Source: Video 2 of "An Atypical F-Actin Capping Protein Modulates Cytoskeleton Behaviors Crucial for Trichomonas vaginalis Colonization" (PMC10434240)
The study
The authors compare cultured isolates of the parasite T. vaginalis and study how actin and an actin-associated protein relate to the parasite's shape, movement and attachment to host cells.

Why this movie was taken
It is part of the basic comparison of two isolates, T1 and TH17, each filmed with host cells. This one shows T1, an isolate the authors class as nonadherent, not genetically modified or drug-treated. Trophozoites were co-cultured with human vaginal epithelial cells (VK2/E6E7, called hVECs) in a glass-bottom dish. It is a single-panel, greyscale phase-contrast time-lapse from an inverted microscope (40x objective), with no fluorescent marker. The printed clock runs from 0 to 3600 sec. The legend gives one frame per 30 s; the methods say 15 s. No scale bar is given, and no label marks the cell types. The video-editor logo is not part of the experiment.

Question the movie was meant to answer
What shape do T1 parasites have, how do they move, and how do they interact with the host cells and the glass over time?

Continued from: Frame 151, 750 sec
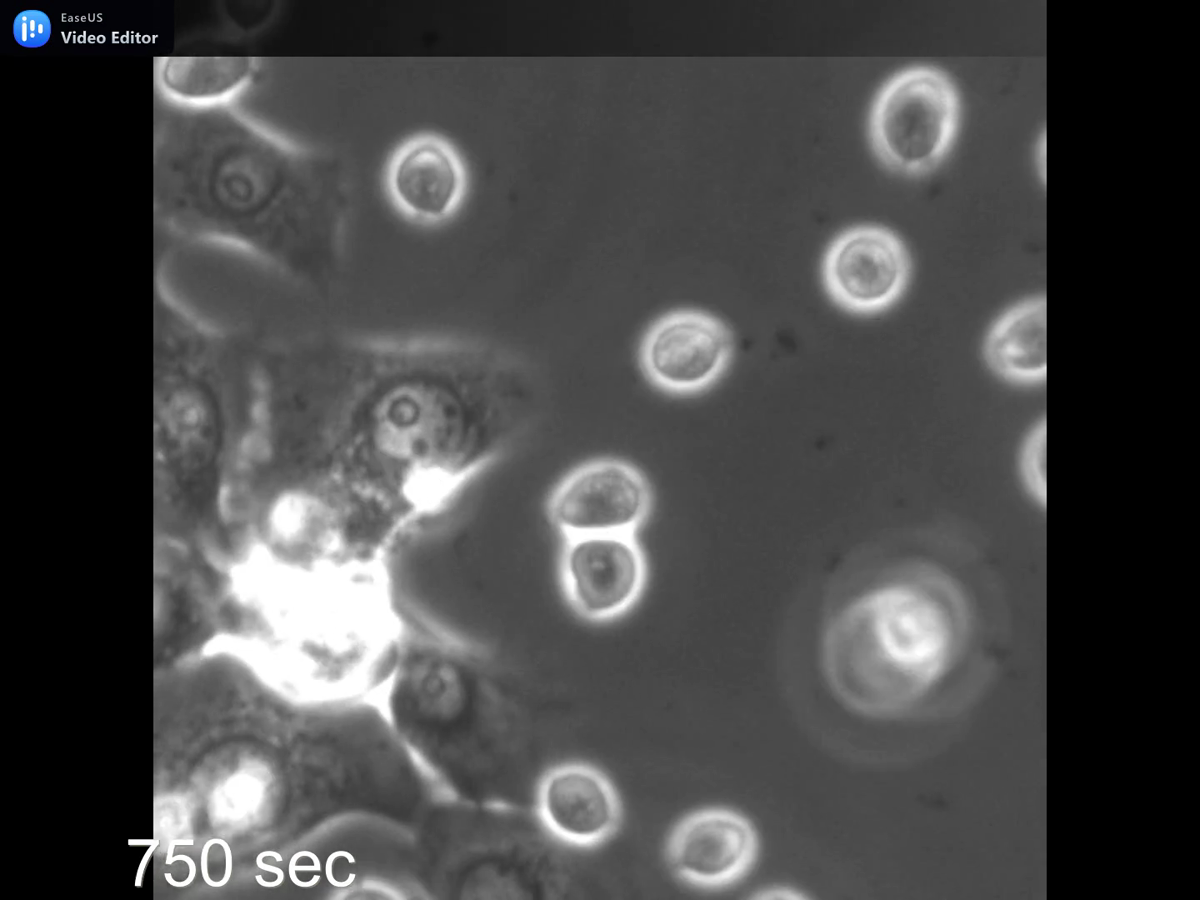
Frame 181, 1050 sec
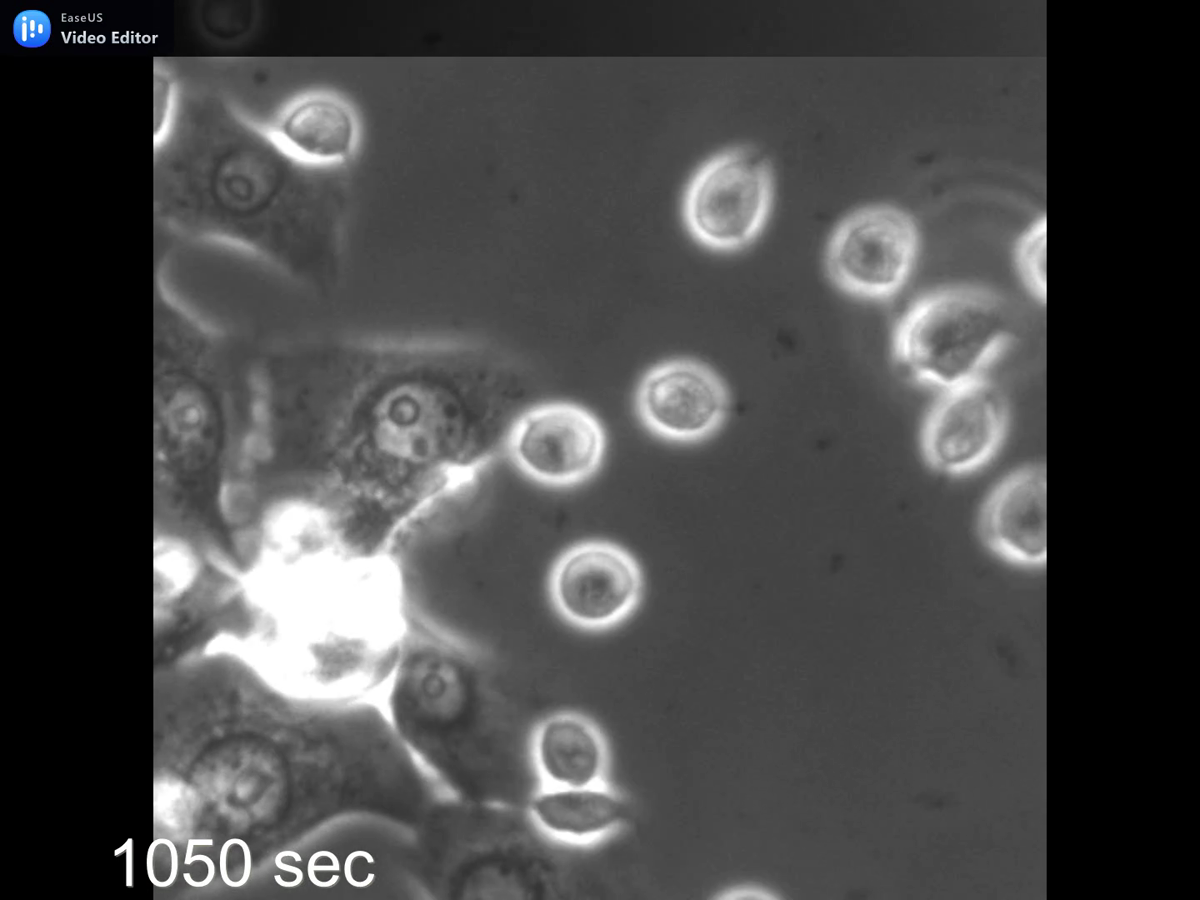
The T1 parasites approach epithelial margins and touch them while staying rounded. One drifts over the glass to the upper hVEC's edge. Another leaves the central pair, briefly forms a chain with a small newcomer and a neighbour, then, once the newcomer goes, remains beside the central hVEC's pointed margin. This persistence could be weak adhesion or simple resting; neither flattens. Bright bodies also left the lower hVEC, uncovering an intact nucleus.

Mobility varies between cells: the former pair's other member barely moved, so lack of spreading does not mean constant motion. The longest stay so far is at the lower hVEC's free margin, where one parasite has now remained for about eleven minutes, sliding by only a small part of its width between most images and keeping a round to ovoid shape. A newcomer touching it looks lens-shaped, either squeezed or tilted.

The ovoid parasite farther out moved away from the side bearing its dark tuft. Since flagella normally pull from the front, this favours a trailing axostyle tip, though passive drift or turning would also fit, so I trust my flagellar reading less.

A broad, notched cell came in from the edge to meet another; its outline suggests deformation, but this displacement argues against firm spreading.

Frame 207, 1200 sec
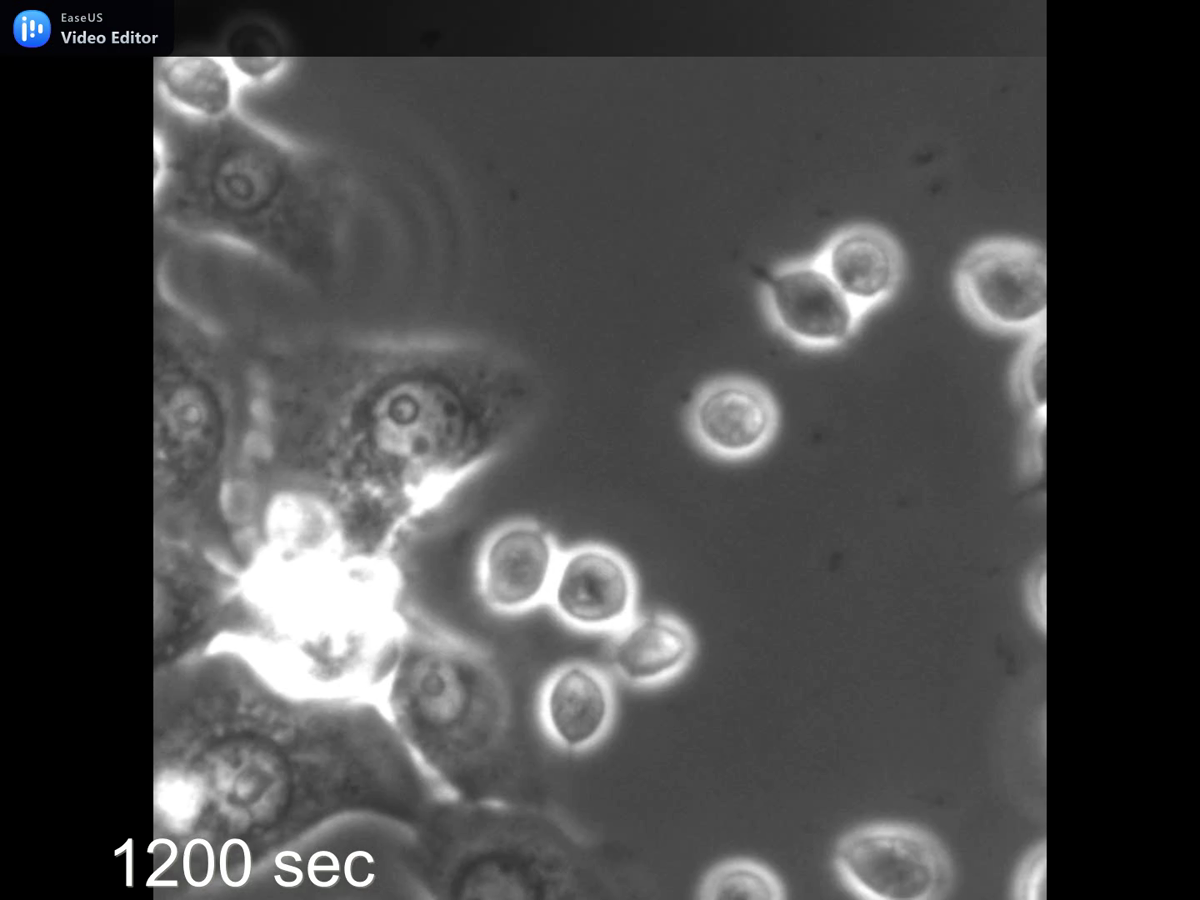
The T1 parasites exchange the epithelial margin for contact with each other, again without spreading. The one beside the central hVEC's pointed margin slid back along it past the bright border body, then left to touch the nearly stationary central parasite. So its earlier persistence was probably weak sticking or resting. At the lower hVEC margin, one paired parasite pivoted around its partner before reaching that same central cell. Touching cells can therefore roll over one another, as expected of loose contact. The upper hVEC's parasite followed its margin and met another there, still rounded.

The broad, notched cell shows the strongest deformation so far: it became a teardrop, then a dark, angular body squeezed between neighbours as the group moved out of view. Its thinner halo may mean local flattening, so cortical actin could contribute, but compression and tilt also fit.

The ovoid parasite farther out moved tuft-last into its neighbour, further favouring an axostyle tip over anterior flagella.

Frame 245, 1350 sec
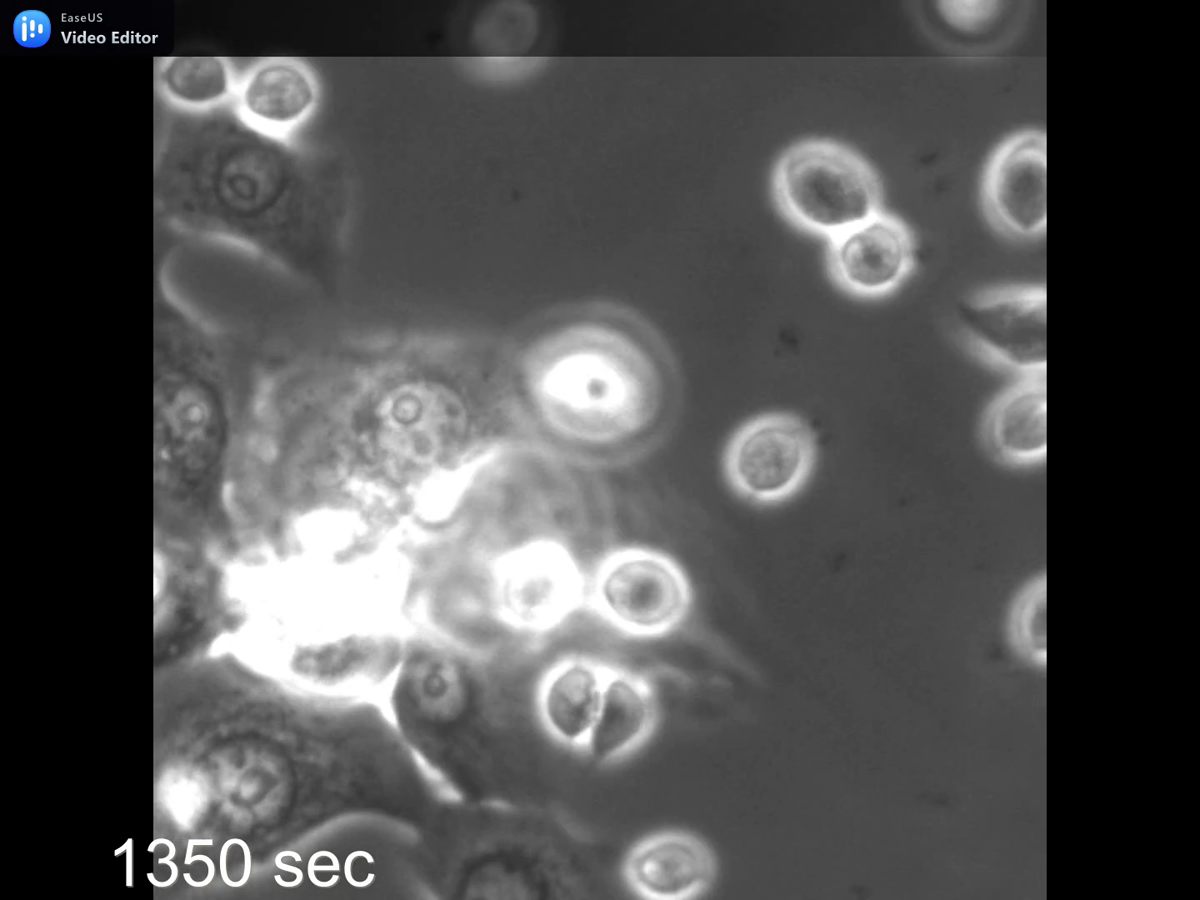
The T1 parasites keep cycling between epithelium, glass and one another, so a return visit need not mean lasting attachment. One member of the central trio left its partners, rested against the clump's edge, moved along to the central hVEC's margin, then rejoined the almost stationary central parasite. It stayed round to ovoid, flattening only where it pressed on neighbours.

Farther out, a group grew to four cells and then shrank to two. This is loose, reversible clustering, perhaps chance meetings with weak sticking.

Near the lower hVEC, two small, half-lens cells now face each other across a cleft. They look like daughters, but a separate round cell came up to its neighbour from below over the preceding images, touched it and then lay beside it, so this is a meeting of two cells rather than a division. A dark, pointed cell at the field edge again suggests deformation, but is too cropped to call amoeboid.

A blurred bright cell and a wispy veil, perhaps loose cell material, now lie out of focus near the clump; they make the central hVEC hazier without showing damage to it.

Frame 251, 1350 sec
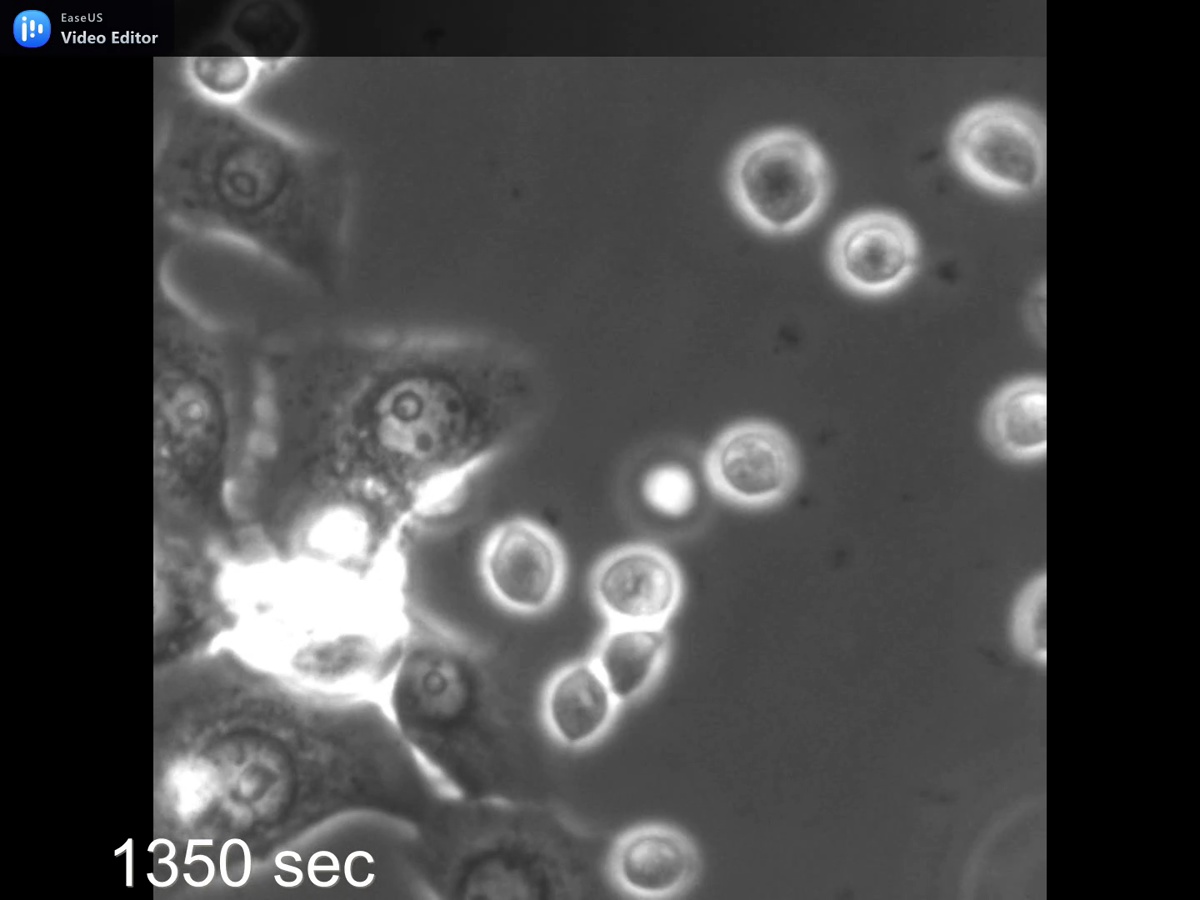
The T1 parasites again loosen and rearrange their contacts rather than consolidating them. The two half-lens cells hinged apart: their long cleft opened to a narrow junction, and one swung up to join the nearly stationary central parasite, forming a chain of three. Both stay small and angular, but each still presses on a neighbour, so compression, perhaps with tilt, is enough to explain the shape. They met as two separate cells, so this parting is a contact being broken and not the end of a division.

The other central partner has moved off and lies free near the clump, ovoid with a pointed lower end. The outer pair also parted, and its larger member now shows a similar point, probably the axostyle tip. The dark, pointed edge cell has gone, which argues against firm spreading.

The veil and large blurred cell have cleared from above the central hVEC, whose nucleus and margin look intact, so the earlier haze was overlying material rather than injury. The clump core persists.

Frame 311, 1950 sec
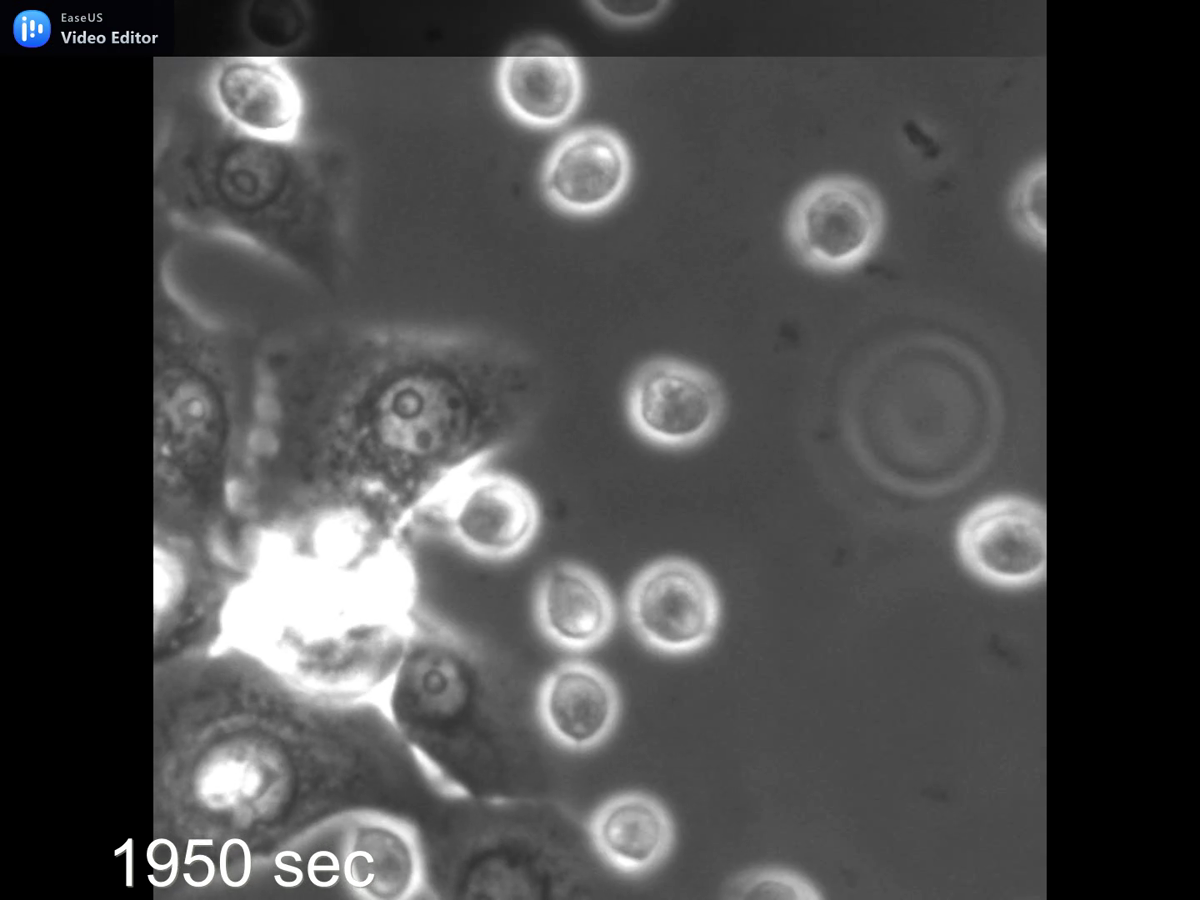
The T1 parasites now hold some epithelial contacts for minutes, yet they still let go. The free ovoid cell moved from near the clump to the central hVEC's pointed margin, and a parasite stayed there for roughly three minutes. The same cell then probably slid along the concave border, where a parasite still rests. Weak surface adhesion could explain such dwelling, but so could a cell lodging against the raised edge.

At the upper hVEC, ordinary-sized parasites rested against the margin in turn. A larger, granular one then settled there under the 1800 s label and has stayed, its oval body beginning to lean along the border.

The two half-lens cells have separated fully. The lower one barely moved and rounded up; its partner probably went to the clump's edge and came back beside the central parasite, ovoid again. Their angular shape was therefore not fixed.

A parasite has entered the notch beside the lower hVEC, its outline angular where it meets the border, suggesting passive conformity to the space. The isolated glass parasite drifted mostly away from its dark tuft, modestly supporting a trailing axostyle tip. The visible hVEC nuclei and margins remain intact.

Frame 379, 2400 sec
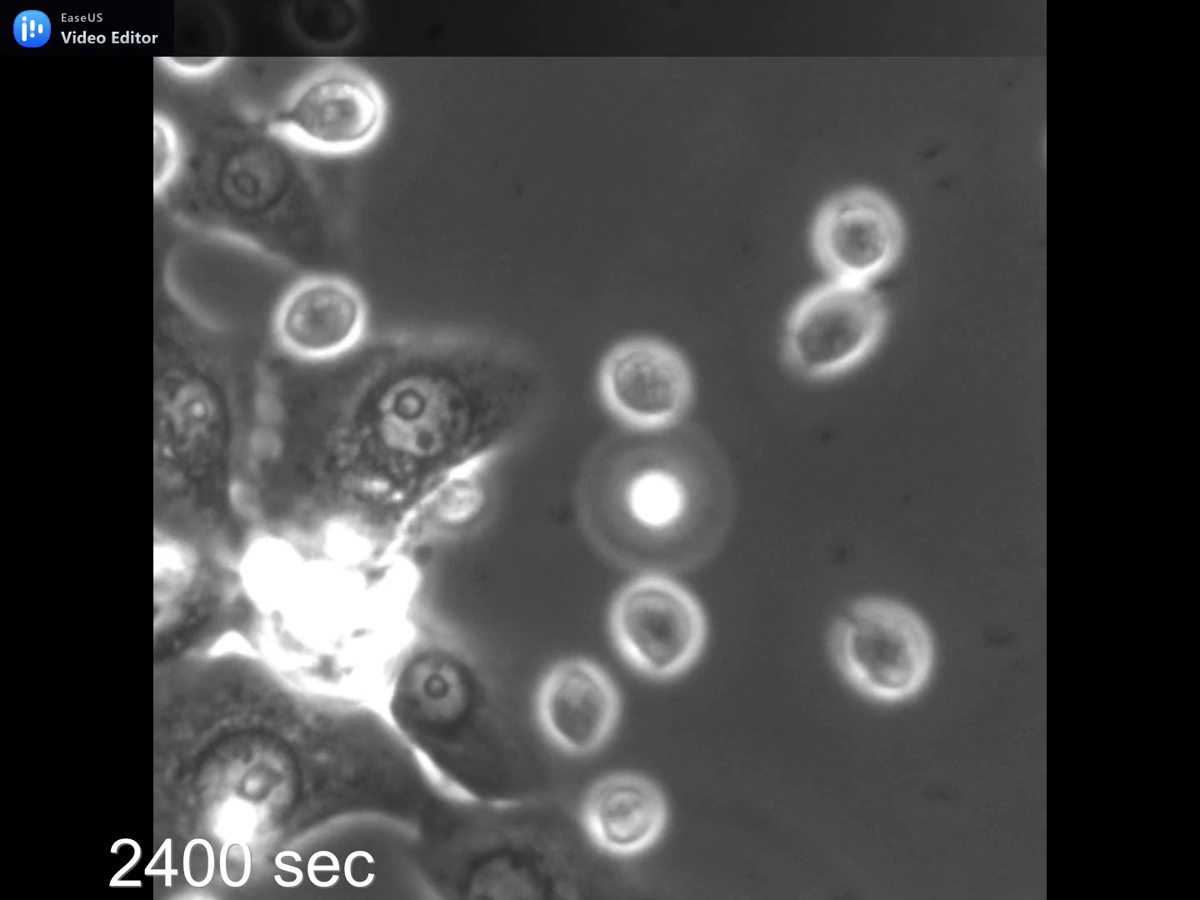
The T1 parasites show their most convincing hold on the epithelium so far, and their nearest approach to spreading. The large granular parasite has stayed at the upper hVEC for about nine minutes. For much of that time it lay along the margin as a long oval, more than one and a half times the length of most neighbours. Its bright halo remains and no pseudopod is visible, so partial flattening onto the hVEC, pressing against its raised edge, or simply a larger cell seen side-on could all explain this.

It then shortened and shifted outward into a teardrop whose narrow dark end points back to the hVEC. This could be a membrane tether or the axostyle tip; in other work the adherent isolate TH17 anchors to hVECs by its axostyle, and T1 does so less (PMC9810166). If attached now, it is held at a small point rather than by a broad contact.

Other contacts still fail. The parasite at the central hVEC's margin slid to the clump's edge and left, exposing a smaller bright body. The notch's occupant also left while the curved bright border remained, so some of its apparent angularity was probably the border itself.

The trio near the clump touched, regrouped and separated, whereas the central glass parasite barely moved. Above that one, a strongly defocused bright body now lies between it and the isolated glass parasite, whose touching neighbour has gone; the neighbour may be lifting off, or another cell may be swimming above. The hVEC nuclei remain intact.

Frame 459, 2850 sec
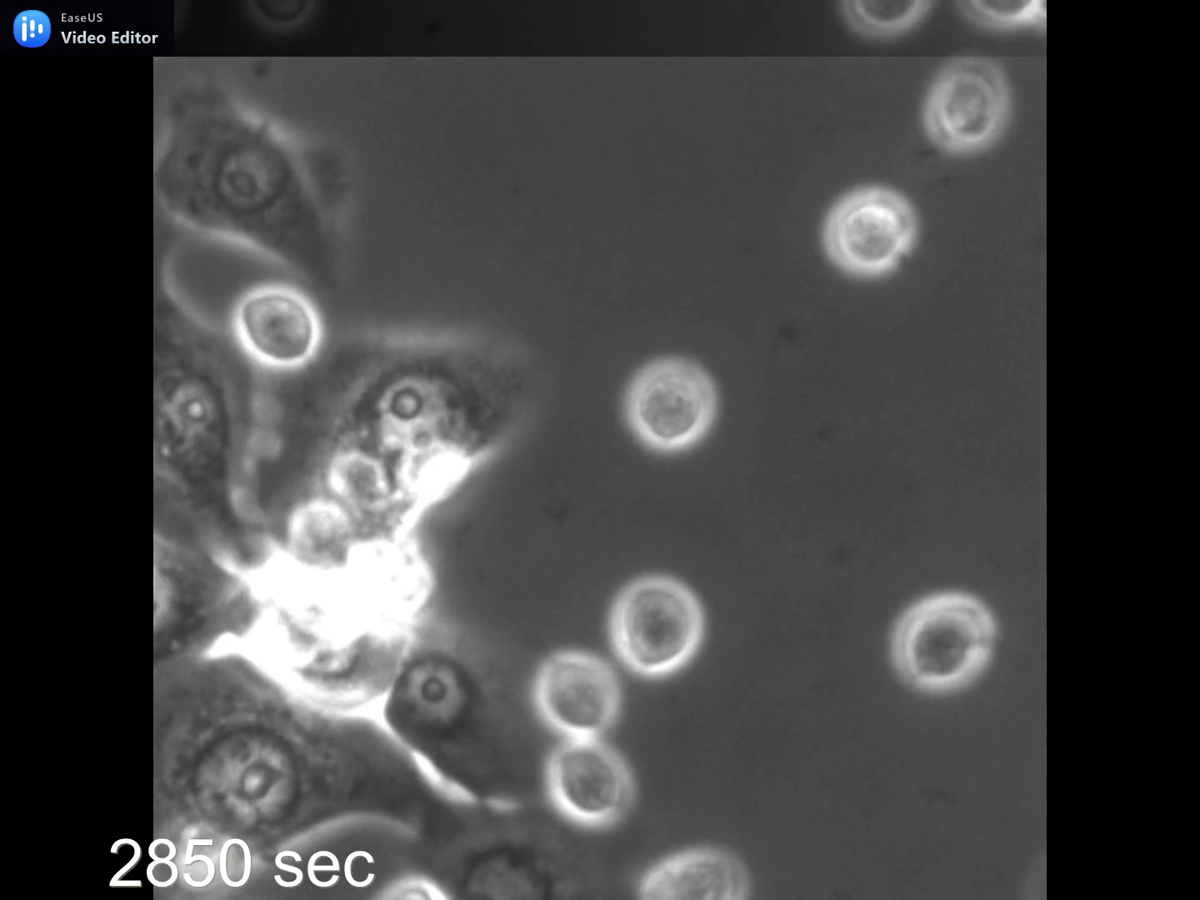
The T1 parasites release one of their long epithelial contacts, while those over the glass are as still as they have been in this movie. The teardrop beside the upper hVEC moved outward until it was nearly out of view by the change from the 2400 to the 2550 s label. A rounded cell then appeared at that margin and was soon gone, so any point attachment there was weak. The upper hVEC itself has changed: its thick border drew in toward the nucleus by up to about half a parasite width, leaving a thin, flat flap out to its old edge. The parasite may have tugged or loosened it, but epithelial cells also reshape on their own.

A second parasite has stayed throughout in the gap between the upper and central hVECs, moving deep into it along the upper cell's border and back out. It remained ovoid, which suggests confinement plus flagellar movement rather than anchorage.

The body at the central hVEC's margin left, but several rounded bodies then built up over this cell's cytoplasm, reaching its pointed edge, as the clump's lower part thinned. Parasites probably redistributed or newly arrived, though some bodies could be hVEC blebs or debris. The nucleus remains distinct, but glare hides the underlying margin.

Over the glass, the central parasite and the two below it hardly left their places for nearly eight minutes, touching at times but staying round. Such rolling in place is known for T1 (PMC9810166); it needs little or no spreading.

